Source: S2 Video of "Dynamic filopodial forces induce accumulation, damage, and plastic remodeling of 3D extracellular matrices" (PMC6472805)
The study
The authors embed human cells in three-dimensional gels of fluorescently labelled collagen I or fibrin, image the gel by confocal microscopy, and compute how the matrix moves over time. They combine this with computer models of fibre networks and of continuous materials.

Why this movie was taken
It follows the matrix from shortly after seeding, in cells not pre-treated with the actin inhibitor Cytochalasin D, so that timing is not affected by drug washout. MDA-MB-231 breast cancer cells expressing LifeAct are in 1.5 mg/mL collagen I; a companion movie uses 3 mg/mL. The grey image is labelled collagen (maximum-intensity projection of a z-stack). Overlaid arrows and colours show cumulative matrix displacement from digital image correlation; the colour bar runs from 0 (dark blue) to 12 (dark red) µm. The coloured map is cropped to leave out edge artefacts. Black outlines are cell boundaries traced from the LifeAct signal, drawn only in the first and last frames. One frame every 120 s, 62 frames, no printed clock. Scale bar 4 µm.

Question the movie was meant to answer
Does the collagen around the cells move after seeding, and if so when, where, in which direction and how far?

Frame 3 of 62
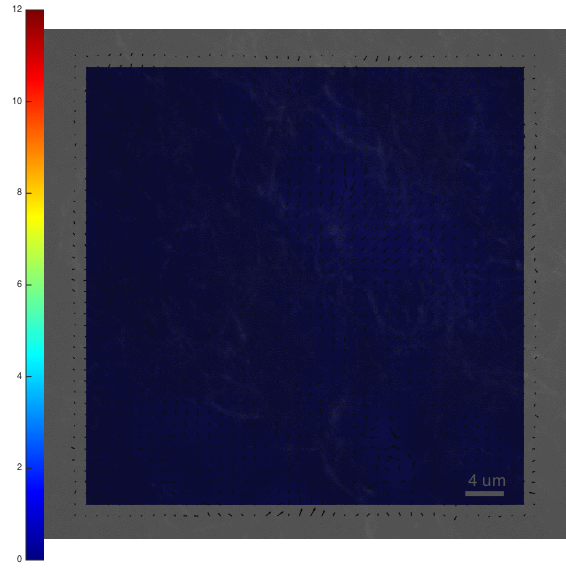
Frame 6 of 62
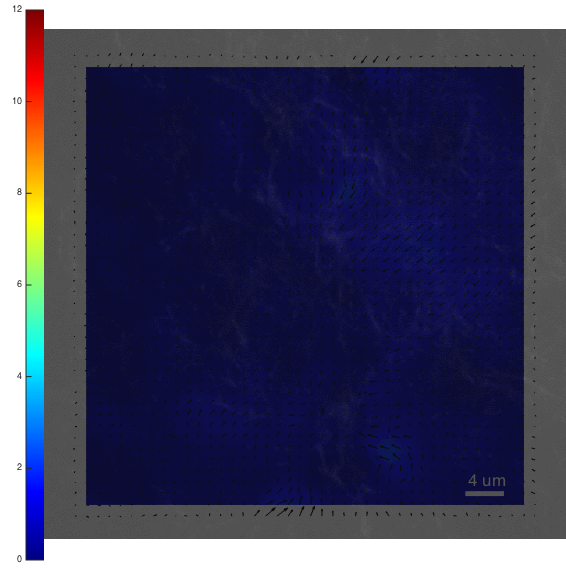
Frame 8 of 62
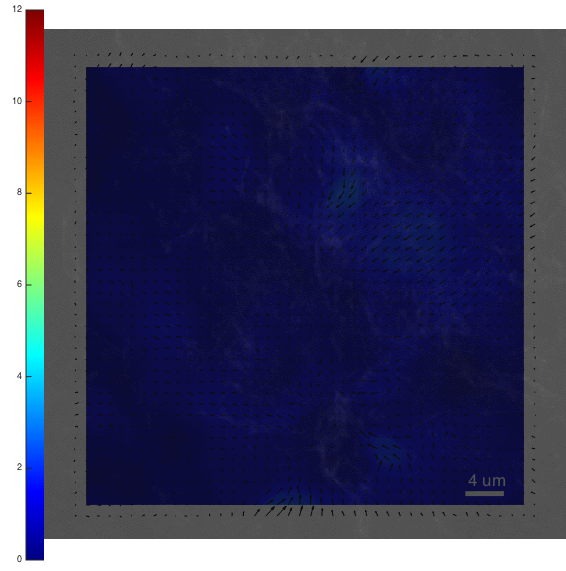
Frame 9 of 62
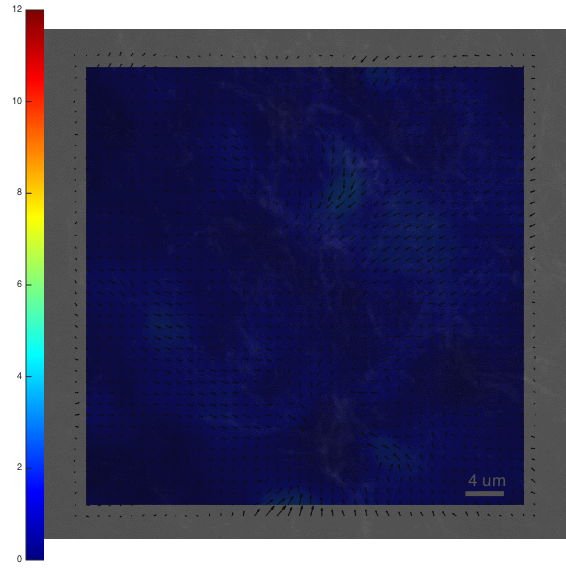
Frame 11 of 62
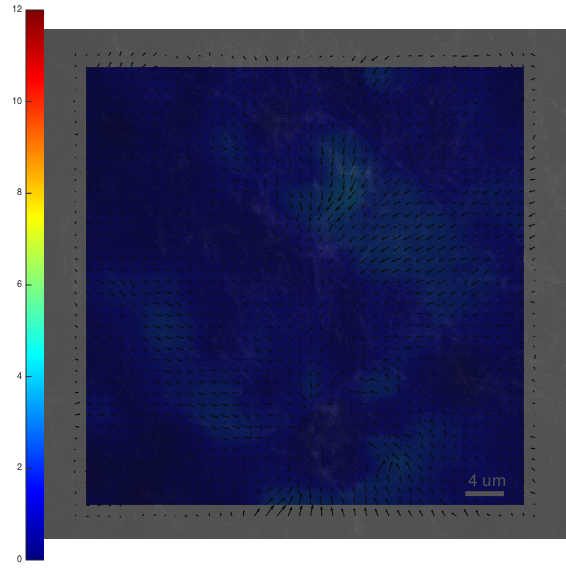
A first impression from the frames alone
The early collagen convergence point lies where the cell is later pointed. By frames 3-6 collagen motion around the still round upper cell aims at a small patch on its neighbour-facing margin, not at the cell centre. Collagen above and inside the outline moves down several µm while this patch hardly moves. The strand later starts from the patch, and the frame 62 outline has a point on the same side, at the strand's origin. I infer that a polarised adhesion or cortical traction site existed before visible spreading and that the matrix it condensed helped set the later protrusion site. A cell already polarised by other cues would give the same picture. One pair and two outlines cannot establish cause.

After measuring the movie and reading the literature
Early collagen convergence faces the neighbouring cell
In the one pair of freshly seeded breast cancer cells that could be tested, collagen converged off-centre on the sides facing each other, but actin was already at such a pole from the first images and the pull of two ordinary contracting cells gives much the same pattern, so there is no evidence that the collagen sets where a cell later points.

What speaks against a wide claim comes first. Only one pair and one further cell could be measured, and no adhesion or myosin marker exists, so cause is untested.

The first reader saw collagen around the round upper cell move towards a patch on the margin facing its neighbour, and proposed a polarised site that preceded spreading and helped set a later point.

Another movie lets us look at the actin. S3 Video is the same field turned upside down (collagen r 0.55 flipped, about 0.07 otherwise), with S3 frame j equal to S2 frame j-1.

The off-centre convergence is real: 3 of 3 cells have it after drift removal. In the upper cell it lies 51-69 px from the centre in frames 3-6, near the patch. Its exact place is not secure: it shifts with the drift reference and the ring of collagen used. The patch also moves, with the cell; collagen inside the outline closes on it by under 1 um early and about 2.5 um by frame 22.

Time order: the outline traced in frame 1 is nearly round (1.04x), yet LifeAct shows a small tip at 75 degrees in the first actin frame and a thin spike at S2 frame 1. So in the one cell tested, collagen convergence did not come before actin at that pole. The paper's Fig 3e marks actin protrusions on the facing poles.

Prediction: sink and final point agree in 2 of 3 cells. The upper cell has an equal point on the opposite side with no sink; the lower agrees well (-101 to -128 against -127 degrees); S1 does not agree. The two matches come from facing cells and are not independent.

Geometry: two evenly contracting cells give neighbour-facing sinks 11-57 px off-centre, larger when displacement fades slowly. The paper's Fig 2b shows slow fading in collagen. In direct fits with free drift, placing the upper source at the pole is better than at the centre at four of four times, but only by 0.01-0.035 in R2, and about half the variance is left. A special pole is thus mildly favoured, not required.

My reading is that neighbour geometry plus a small, already attached actin point makes the pattern. That an early polarised site existed is compatible with the data; that condensed collagen set the later point is not shown. Local actin protrusions pulling fibres is the source paper's own model, and related results are in PMC9098560 and PMC2764386. New are the sink position and its timing against actin, in one pair.

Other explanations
1. Geometry alone. Isotropic two-cell null offsets 57, 48, 30, 11 px for decay powers 0.3, 0.5, 1, 2 against 51-69 observed. For: slow collagen decay in Fig 2b; centroid sources fit nearly as well. Against: pole source fits better at all four times, by 0.01-0.035 in R2; the S1 sink is off-centre without a visible neighbour. About 0.35 as sufficient by itself (this overlaps the combination above).
2. Polarised site before spreading, without a causal role for the collagen. For: tip and actin at the start, final point on the same side (2 of 2 S2 cells: lower traced outline maximum -127 deg in both frame 1, 1.08x, and frame 62, 1.32x). Against: start tips small, one pair. About 0.5 as a contributor.
3. Condensed collagen helps set the later point. For: sink and final point agree in 2 of 3 cells; strand begins at the patch. Against: upper tip already there; equal opposite point without a sink; S1 mismatch. About 0.1, untested.
4. Drift or analysis choice. For: position moves greatly with drift reference and ring. Against: interior collagen closes on the patch whatever the drift. Explains the false precision, not the direction.
5. Passive tether by a pre-existing fibre at the spike: not separable from 2.

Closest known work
PMC6472805 (source, opened): nearest. Same cells, actin protrusions on facing poles, fibre pulling proposed. New here: sink position, its timing against the actin, and the two-cell null.
PMC9098560 (opened, passages): bladder cancer cells in collagen; dense actin regions correlate with largest collagen displacements, asymmetric fields. Differs: migrating cells, 10 min steps, no early-sink test.
PMC2764386 (opened, passages): fibroblasts in 3D collagen; single pseudopods pull fibres to the cell, most in the first 2 h. Differs: no sink location.
PMC6946139 (opened, passages): endothelial sprouts, protrusion and matrix deformation at minute scale. Differs: sprouts.
PMC11244807 (search opening only, not opened): model of dense bands joining contracting cells.

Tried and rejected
Time matching gave no output in a check, hit its search bound in a check, was redone in a check. Far-field tracking on S2 red was noisy on the left (r 0.1-0.5) and dropped. Sink code crashed in a check, rerun in 23. Rim LifeAct by sector gave no clear peak. Per-frame lower-cell tip angles from LifeAct jump, so the traced outlines were used for it. Source fits with free centres were unstable. My first version said the cell was 'never unpointed' and gave 0.75: the near-round traced outline and the lower-cell match made me withdraw this. Scale: S3's 20 um bar is 111 native px, about 7.7 S2 px/um; the S2 bar read by eye implies about 9.5, so S2 lengths may be off by about 20%. No actin after S2 frame 22 apart from the frame 62 outline.

